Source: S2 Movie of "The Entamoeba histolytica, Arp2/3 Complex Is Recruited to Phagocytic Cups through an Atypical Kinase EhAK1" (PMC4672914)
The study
The authors work on Entamoeba histolytica, the parasite that causes amoebiasis, and ask how signalling after a particle attaches to the cell surface is coupled to the actin cytoskeleton during phagocytosis. They use red blood cells (RBCs) as the main particle. EhARPC1 is the amoebic version of a subunit of the Arp2/3 complex, which branches actin filaments.

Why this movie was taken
To follow EhARPC1 in living trophozoites given RBCs, alongside staining of fixed cells. The amoebae (strain HM-1:IMSS) express EhARPC1 tagged with GFP. Left panel: GFP-EhARPC1 fluorescence (green). Right panel: the same field in transmitted light (DIC), where RBCs have to be recognised, as no RBC dye is mentioned for this movie. Cells were on a glass-bottom dish at 37°C, on a confocal microscope. The printed clock runs from 0 to 0.800 s over 41 frames, about 20 ms per frame; the methods say 10 ms intervals, so the true interval is unsure. Scale bar 10 µm.

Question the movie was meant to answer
Where is GFP-EhARPC1 in the amoeba while it interacts with RBCs, and does its distribution change over time?

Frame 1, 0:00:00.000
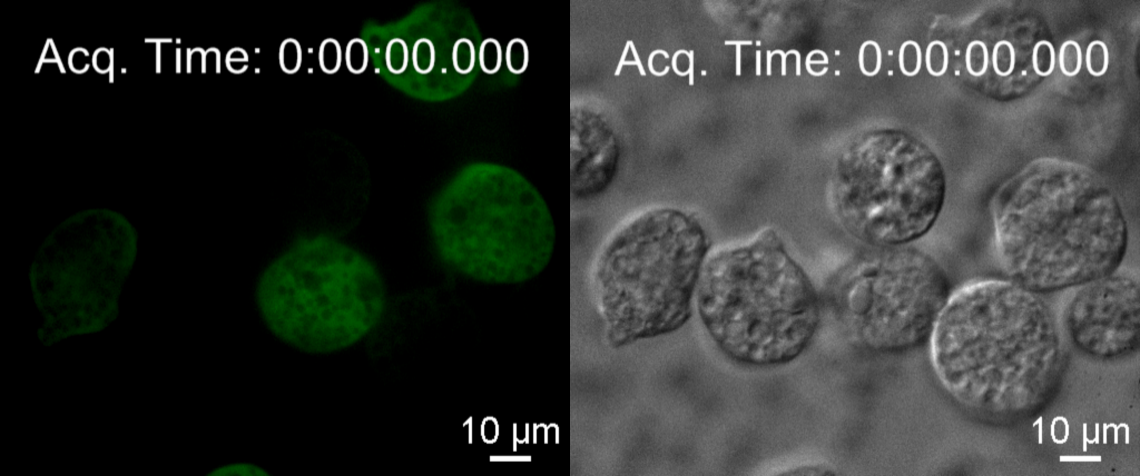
The trophozoites are feeding cells that hunt by phagocytosis. In *E. histolytica*, a red cell binds surface lectins, signalling begins beneath the contact, and actin builds a cup that closes around the prey. The Arp2/3 complex nucleates branched filaments that can push membrane outward; EhARPC1 is one of its subunits, so GFP-EhARPC1 reports where the complex is, though not whether it is active. The experiment asks whether the complex gathers at sites of red cell contact.

At this moment most of the tagged protein sits in a cytoplasmic pool. The brightest amoebae are filled with signal, interrupted by dark round vacuoles and vesicles that exclude it. Expression varies widely, and several amoebae visible in transmitted light have almost no signal. The dim amoeba at the far left shows a thin cortical rim brighter than its interior, continuing into a small protrusion, which fits a cortical fraction of EhARPC1.

Most trophozoites are rounded, with a few blunt or pointed protrusions. I cannot identify an unambiguous attached red cell or a labelled cup. One bright amoeba contains an oval body roughly the size of a red cell, possibly ingested prey or a vacuole, but no distinct EhARPC1 ring surrounds it.

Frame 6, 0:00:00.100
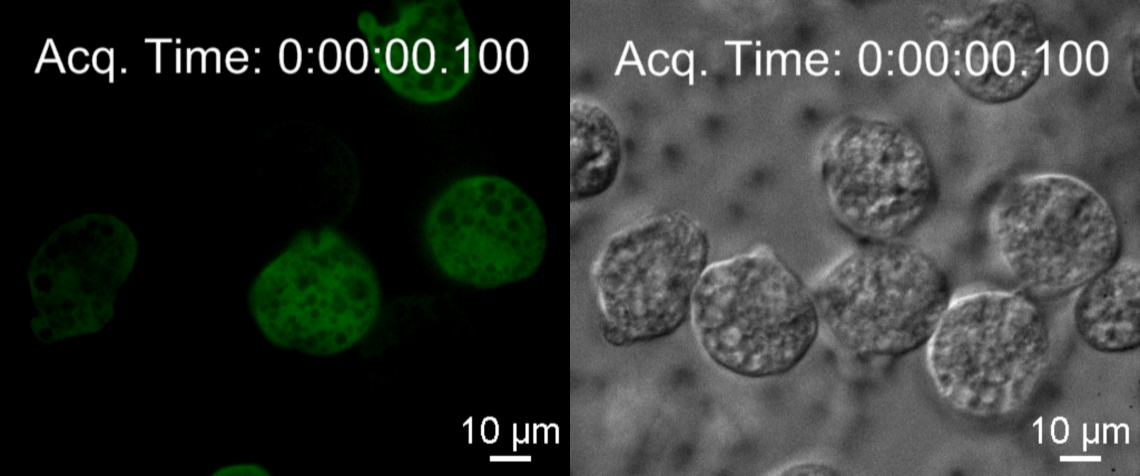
The trophozoites are reshaping their edges while most GFP-EhARPC1 stays in the cytoplasm. The central bright amoeba develops a narrow notch between two small lips, where it meets the nearly unlabelled amoeba above. The lips are no brighter than the cell body and hold no visible red cell, so this could be a fold, paired protrusions or the start of a cup; EhARPC1 enrichment is not evident. The amoeba at the top edge extends a rounded knob that now carries signal, and the dim amoeba's protrusion rounds up with a faint rim around a dark centre. These resemble blebs, which *E. histolytica* is known to produce by cytoplasmic pressure, or small pseudopods.

Vacuoles appear larger and sharper, partly because the focal plane has changed. The oval body noted earlier is no longer distinct, so it is weak evidence of ingestion.

Some amoebae shift 2–3 µm in different directions, implausibly fast for crawling in 0.1 s; the true interval is probably longer.

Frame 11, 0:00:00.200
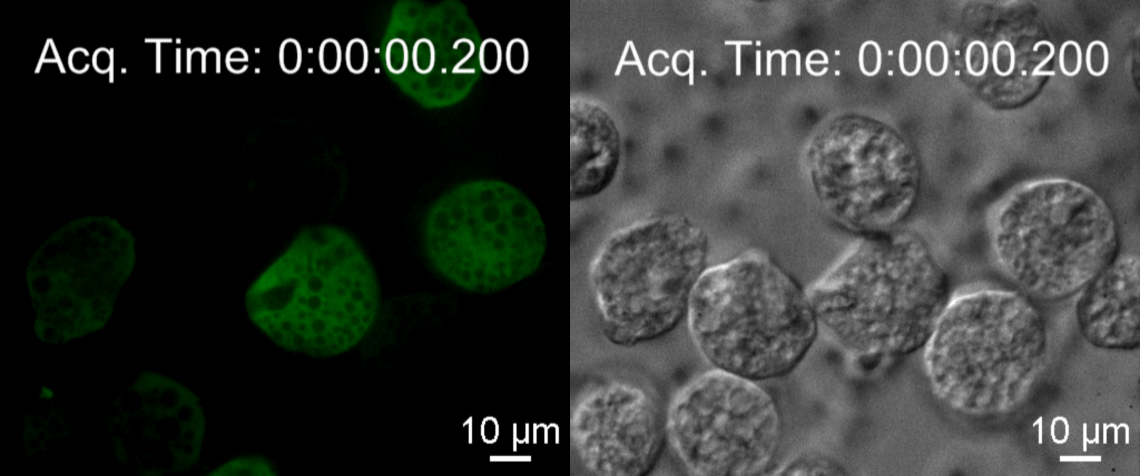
The central amoeba is starting an uptake on its tapered flank, beside a weakly labelled neighbour. A wedge of excluded GFP-EhARPC1 appears there at 0.14 s and reaches about 10 µm, and transmitted light shows a short granular, creased finger in the same place. The wedge could be a deep membrane fold, a large vacuole or an engulfment cup seen in section. Its upper margin brightens as it opens, from no enrichment to about 1.3 times the brightest cytoplasm elsewhere in the cell. This is an early hint of Arp2/3 gathering.

The notch at the apex closes over rather than vanishing: a small EhARPC1-free pocket remains just beneath, where a dark patch marks contact with the upper, nearly unlabelled amoeba. A small round body at the central amoeba's lower edge might be a red cell, but it lacks an EhARPC1 patch.

The top amoeba's knob shrinks away and the dim amoeba's protrusion flattens. Such reversibility fits blebs, though small pseudopods also retract.

Two more trophozoites come into focus, probably settling from the medium, one weakly expressing EhARPC1. Settling this far also suggests that more than 0.1 s has passed.

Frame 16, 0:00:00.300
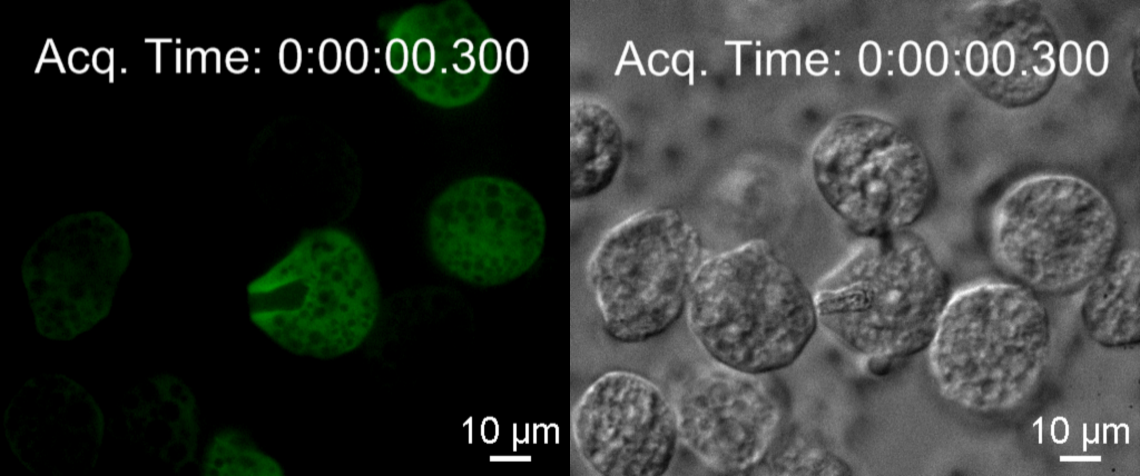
The central amoeba is drawing in an elongated body from its contact with the weakly labelled neighbour. The GFP-EhARPC1-free wedge lengthens into a straight-sided channel about 14 µm long, reaching the cell edge, while transmitted light resolves a granular finger in the same place. This makes the earlier vacuole reading unlikely and favours a deep cup with contents.

The contents could be a stretched red cell or a piece of the neighbouring amoeba. *E. histolytica* is known to take bites of live host cells through long, thin tunnels (PMC5524646), but continuity with the neighbour is not resolved here.

GFP-EhARPC1 now clearly lines the outer part of the channel. The upper wall reaches about 1.6 times the brightest cytoplasm elsewhere in the cell and stays bright for some 10 µm from the mouth; the lower wall is bright for about 6 µm, and the blind end is not enriched. This fits Arp2/3 recruitment near the mouth, where branched actin could drive the lips along the prey, although the signal cannot show Arp2/3 activity.

A second contact is developing at the apex. The EhARPC1-free pocket there curls into a hook, and a dark bar grows inward beneath the upper amoeba. The round body at the lower edge stays outside, without an EhARPC1 patch.

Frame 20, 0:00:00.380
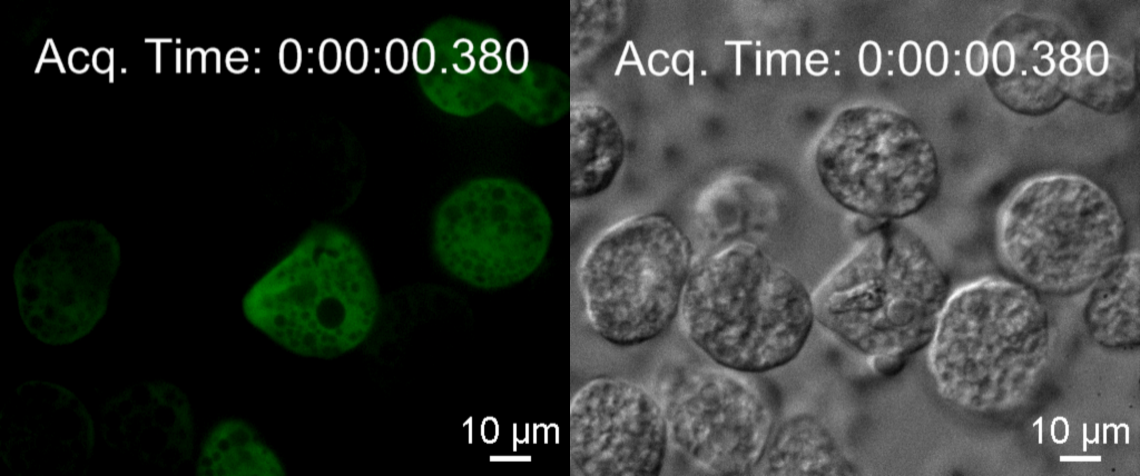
The central amoeba appears to be sealing the first cup and taking its contents inside. The channel's mouth narrows first, then the GFP-EhARPC1-free space fades from the tip inward until labelled cytoplasm fills the tapered flank. Transmitted light still shows the granular finger, now set back from the edge, so it has probably been internalised rather than released. The focal plane is also drifting, so the cup could simply have left the optical section.

GFP-EhARPC1 remains about 1.4 times the brightest cytoplasm elsewhere at the tip where the mouth was, down from 1.6, which could mean Arp2/3 lingering at the closure site.

A second target is already being engaged at the apex. Transmitted light shows a dark stalk running into the amoeba from its contact with the upper neighbour, with a blurred round bead beside that contact, over the hook-shaped EhARPC1-free cleft.

Deeper in this amoeba, a smooth round 7 µm compartment excluding EhARPC1 comes into view beside the granular finger. It could be a vacuole, the nucleus or an ingested red cell; no EhARPC1 ring surrounds it.

The top amoeba probably sends out a large lobe, as labelled, vacuole-bearing cytoplasm fills it.

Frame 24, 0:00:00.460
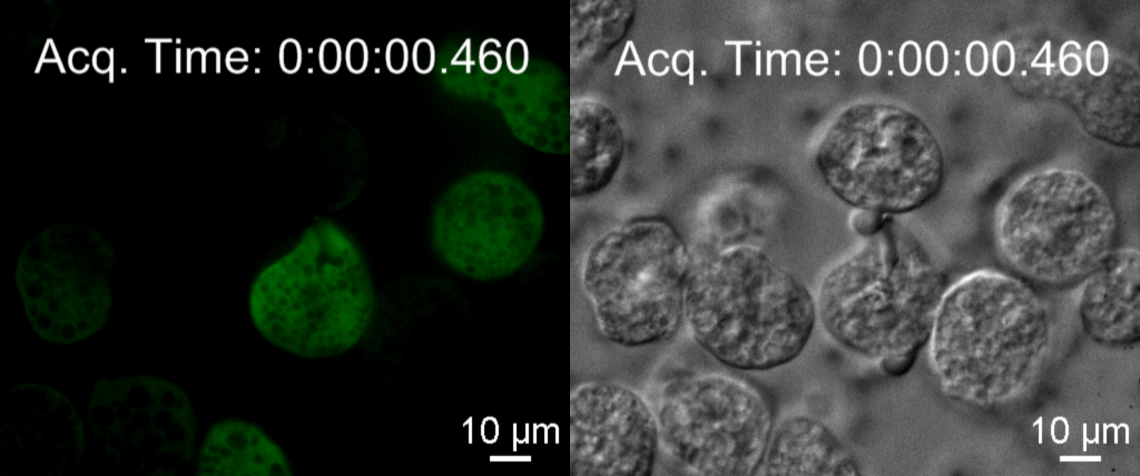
The central amoeba is opening a second cup at its apex, around the target it has been touching below the nearly unlabelled neighbour. The bead has come into focus as a smooth round body about 7 µm across, probably a red cell, joined to a narrow stalk running more than 10 µm into the amoeba. *E. histolytica* is thought to draw red cells in through a tight opening, stretching them into a tube, which would fit this bead-and-stalk shape. A membrane tether between the two amoebae could look similar, and two amoebae are known to compete for the same red cells (PMC4066688).

GFP-EhARPC1 is excluded from the short cleft around the stalk, and a vesicle-free patch is growing on one side of it, already about 1.25 times the brightest cytoplasm in the cell body. This is probably the first lip, with Arp2/3 beginning to gather there.

The tapered flank has rounded up, as expected once its earlier contact is released, and its EhARPC1 brightness is fading. The 7 µm smooth compartment fades from view, probably moving out of the focal plane. In the top amoeba, labelled, vacuole-filled cytoplasm swells the lobe while the original body shrinks, strengthening the reading of cytoplasm streaming into a pseudopod.

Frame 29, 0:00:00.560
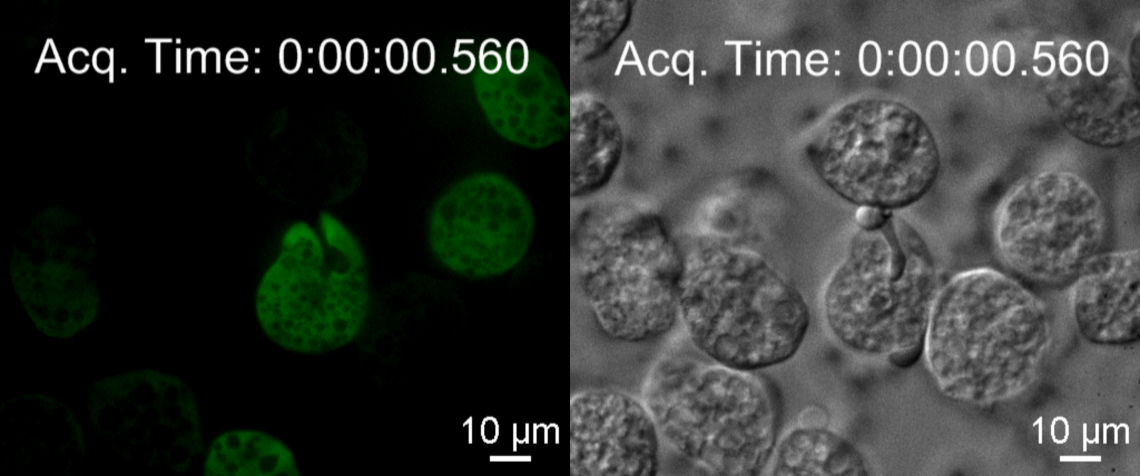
The central amoeba is deepening the cup at its apex around the bead-and-stalk target. The short cleft opens into a channel that ends in a wider pocket free of GFP-EhARPC1, and in transmitted light the stalk fills the same path and ends in a smooth, thickening club. The bead outside is at most slightly smaller, about 6 µm, so red cell material may be starting to pass through the narrow neck into the inner bulb. This makes suction of a deformed red cell more likely than a tether between the amoebae, although the bead still touches the upper neighbour.

Two lips now rise on either side of the channel. The right lip is vesicle-free and reaches about 1.5 times the brightest cytoplasm in the cell body, and the left tip matches it. The enrichment covers only the outer part of the lips and fades toward the pocket. This repeats the pattern of the first cup and fits Arp2/3 gathering at the advancing lips, where branched actin probably extends them, though thickness could contribute.

The body at the lower edge flattens without an EhARPC1 patch. The top amoeba rounds up as its old body empties into the lobe.

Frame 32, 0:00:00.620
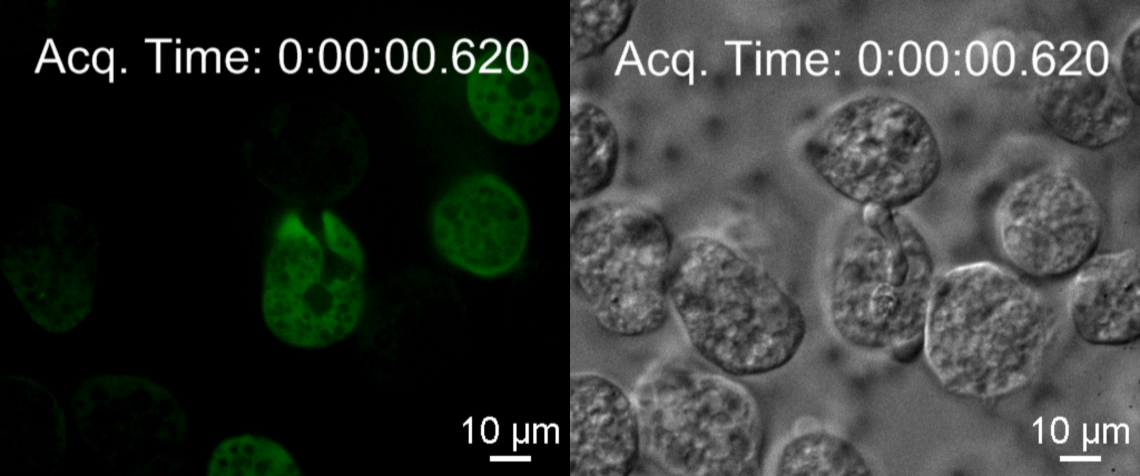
The central amoeba is pushing its cup lips up around the remaining bead of its probable red cell target. The left lip sharpens into a tall point while the right stays a thin tongue, and together they flank the bead, which still touches the upper neighbour. The bead has shrunk to about 4 µm as the neck leading inward from it widens, consistent with its contents passing inside.

Both lips are largely vesicle-free, and GFP-EhARPC1 is brightest toward the left tip, about 1.7 times the brightest cytoplasm in the cell body. That strengthens the case for Arp2/3 gathering at the advancing rim, where branched actin probably drives extension. The lower channel walls show no comparable enrichment, so recruitment may be confined to the rim.

The amoeba narrows while the inner pocket widens around the stalk and bulb.

A 7 µm EhARPC1-free compartment appears just below the pocket. It holds a granular, ringed body, unlike the smooth compartment seen earlier. The granular finger from the first uptake has shortened into this ring in the same part of the cell, so this is probably the first prey in its phagosome, now seen nearly end-on; it has no labelled rim.

The lower-edge body stays outside without an EhARPC1 patch.

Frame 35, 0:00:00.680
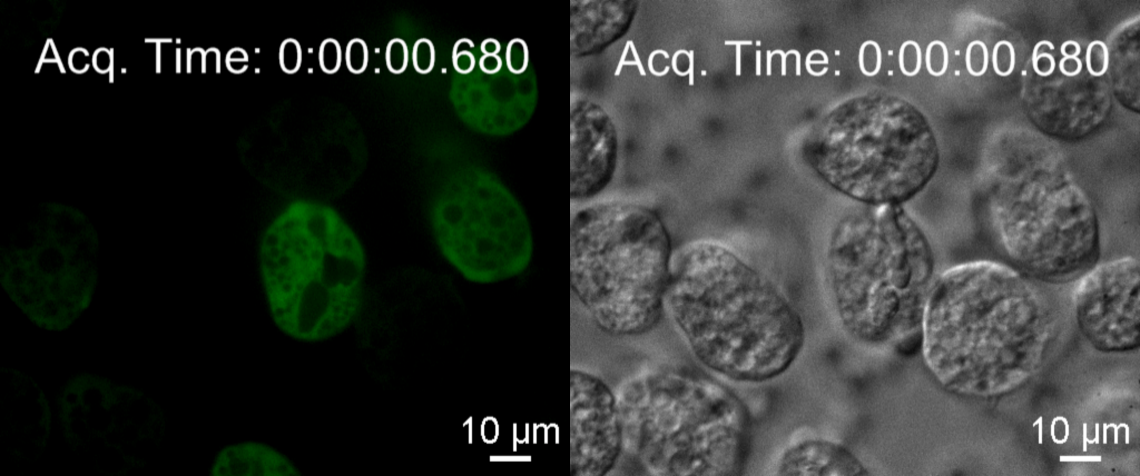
The central amoeba appears to be closing its cup over the last of the probable red cell. The two lips converge on the neck and then meet across the mouth, leaving a small GFP-EhARPC1-free pocket beneath a continuous labelled apex. In transmitted light the outer bead shrinks to a speck against the upper neighbour, while the stalk inside becomes wavy and beaded, as expected if its contents have been drawn in. A residual tether or closure only in this optical section remains possible.

GFP-EhARPC1 in the closing apex falls to about 1.25 times the brightest cytoplasm in the cell body, and the deeper pocket has no labelled rim. This fits Arp2/3 acting mainly at the closing lips and starting to leave as they meet.

The compartment below stretches from 7 to about 12 µm, and its granular contents elongate with it, as expected for the first prey turning in its phagosome.

The amoeba on the right elongates, with an EhARPC1-bright crescent along its lower edge, probably a cortical or pseudopodial zone, without a visible red cell. At its other end a blurred lobe grows above the focal plane. The dim amoeba at the far left begins to brighten at one spot on its edge, next to its neighbour.

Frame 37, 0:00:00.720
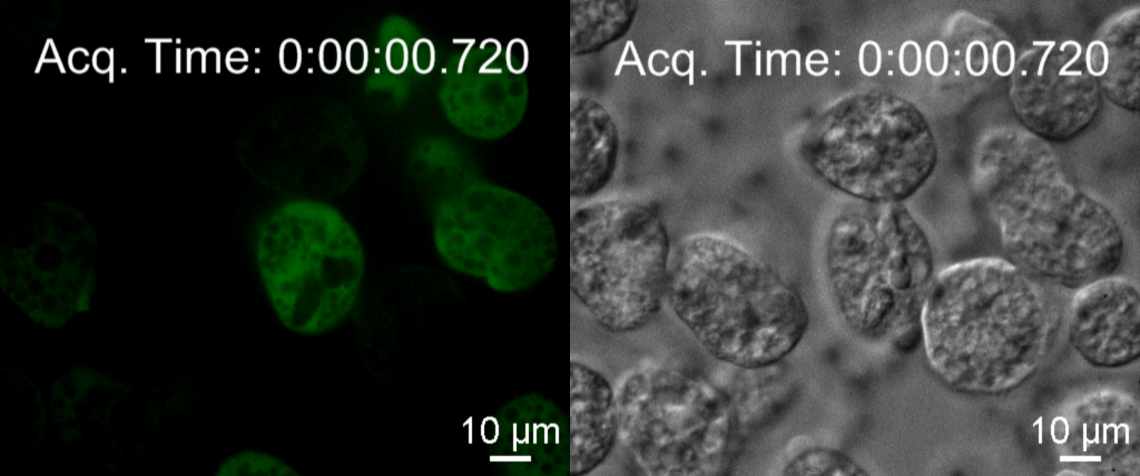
The central amoeba has probably finished taking in its second target. The small pocket beneath its apex disappears, labelled cytoplasm runs unbroken across the former mouth, and in transmitted light the outer bead is lost while the stalk gathers toward a smooth, club-shaped body inside. The apex is now only about a tenth brighter in GFP-EhARPC1 than the brightest cytoplasm deeper in the cell, so most of the enrichment has gone. The deeper compartments persist without labelled rims.

The right amoeba abruptly stretches from about 30 to over 40 µm in this section. It pushes out a broad lobe at one end, which first fills with smooth, streaked cytoplasm and then with vacuoles, while the labelled lobe at its other end rises into focus. The advancing edge shows no EhARPC1 enrichment, which suggests bleb-like expansion rather than Arp2/3-driven pushing. The streaked, vesicle-free cytoplasm is no brighter than the rest of that cell, so vesicle exclusion alone need not raise the signal. The crescent shrinks to a small nub on the lower edge.

The dim amoeba at the far left forms a vesicle-free protrusion beside its neighbour, with EhARPC1 about 2.7 times its typical cytoplasm, a new local gathering.

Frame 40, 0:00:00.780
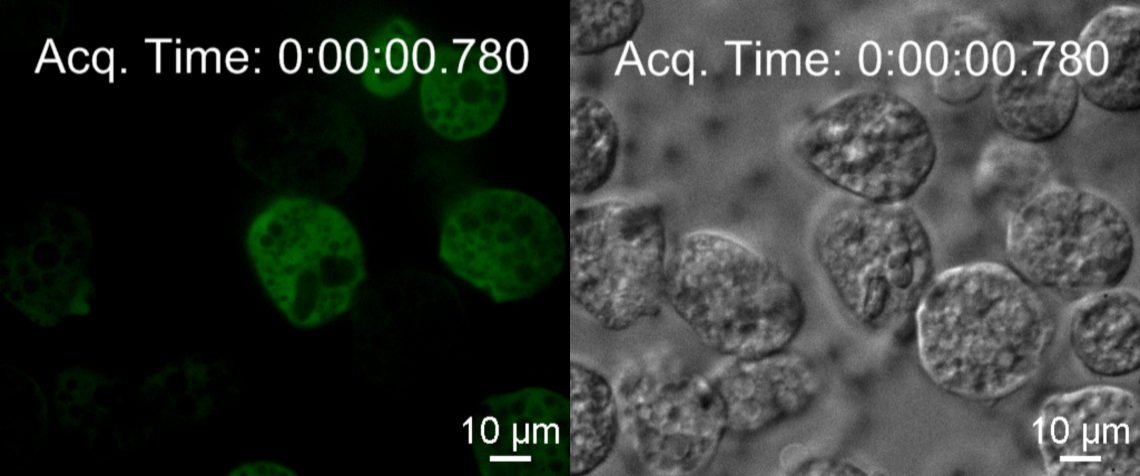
The central amoeba is packaging its prey after uptake. The stalk no longer reaches the apex, and transmitted light shows two compact bodies deeper in the cytoplasm, matching two GFP-EhARPC1-free compartments: the smooth remains of the second target, and below it the granular body that probably came from the first. Neither has a labelled rim, and the apex now blends with vesicle-filled cytoplasm, so the enrichment at closure was short-lived. A new EhARPC1-bright crescent, about 1.3 times the brightest cytoplasm in the cell body, appears on the opposite, left flank without a visible red cell, so cortical gathering is not limited to cups.

The dim left amoeba's bright protrusion enlarges, with a small concavity beside it at the contact with its neighbour. It could be a pseudopod or the lip of a new cup; no red cell is resolved.

In a partly hidden amoeba at the top, labelled cytoplasm closes from a crescent into a thick ring around a dark centre about 5 µm wide. The ring is no brighter than neighbouring cytoplasm, so a vacuole coming into focus is at least as likely as a cup.

The right amoeba's rear loses EhARPC1 signal while its blurred outline persists, so the rear may have lifted from the section or be a separate cell.

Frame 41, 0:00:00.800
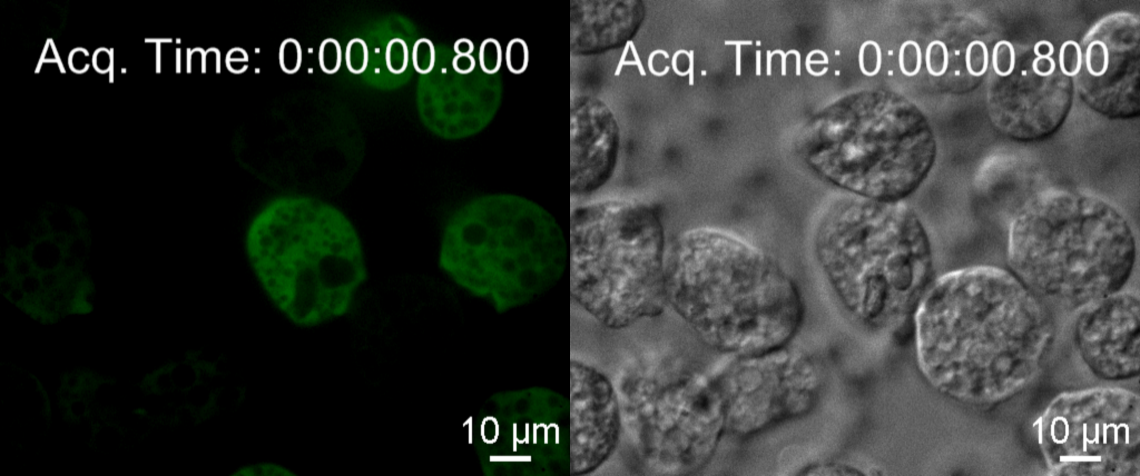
The central amoeba is holding its internalised prey with little further change. Both GFP-EhARPC1-free compartments and their matching bodies persist without labelled rims, while vesicle-filled cytoplasm occupies the former mouth and the bright crescent on its flank remains. This supports Arp2/3 gathering only briefly at the lips, although no red cell dye confirms the cargo and no free cytoplasmic marker corrects for thickness.

The dim left amoeba keeps its EhARPC1-bright protrusion and the concavity beside it. It has not retracted over several frames, unlike the blebs seen early on, so an actin-supported pseudopod or cup lip is more likely.

The top amoeba's thick ring dissolves into diffuse signal, leaving only a small dark gap near its upper side. This fits cytoplasm around a vacuole passing through focus better than closing lips.

Beside the right amoeba, the blurred body reshapes into a clearer, smooth-edged dome, now without EhARPC1 signal. It probably lies outside the optical section, as a lifted lobe of this amoeba or a separate cell. The right amoeba keeps its small labelled nub, with no visible red cell.

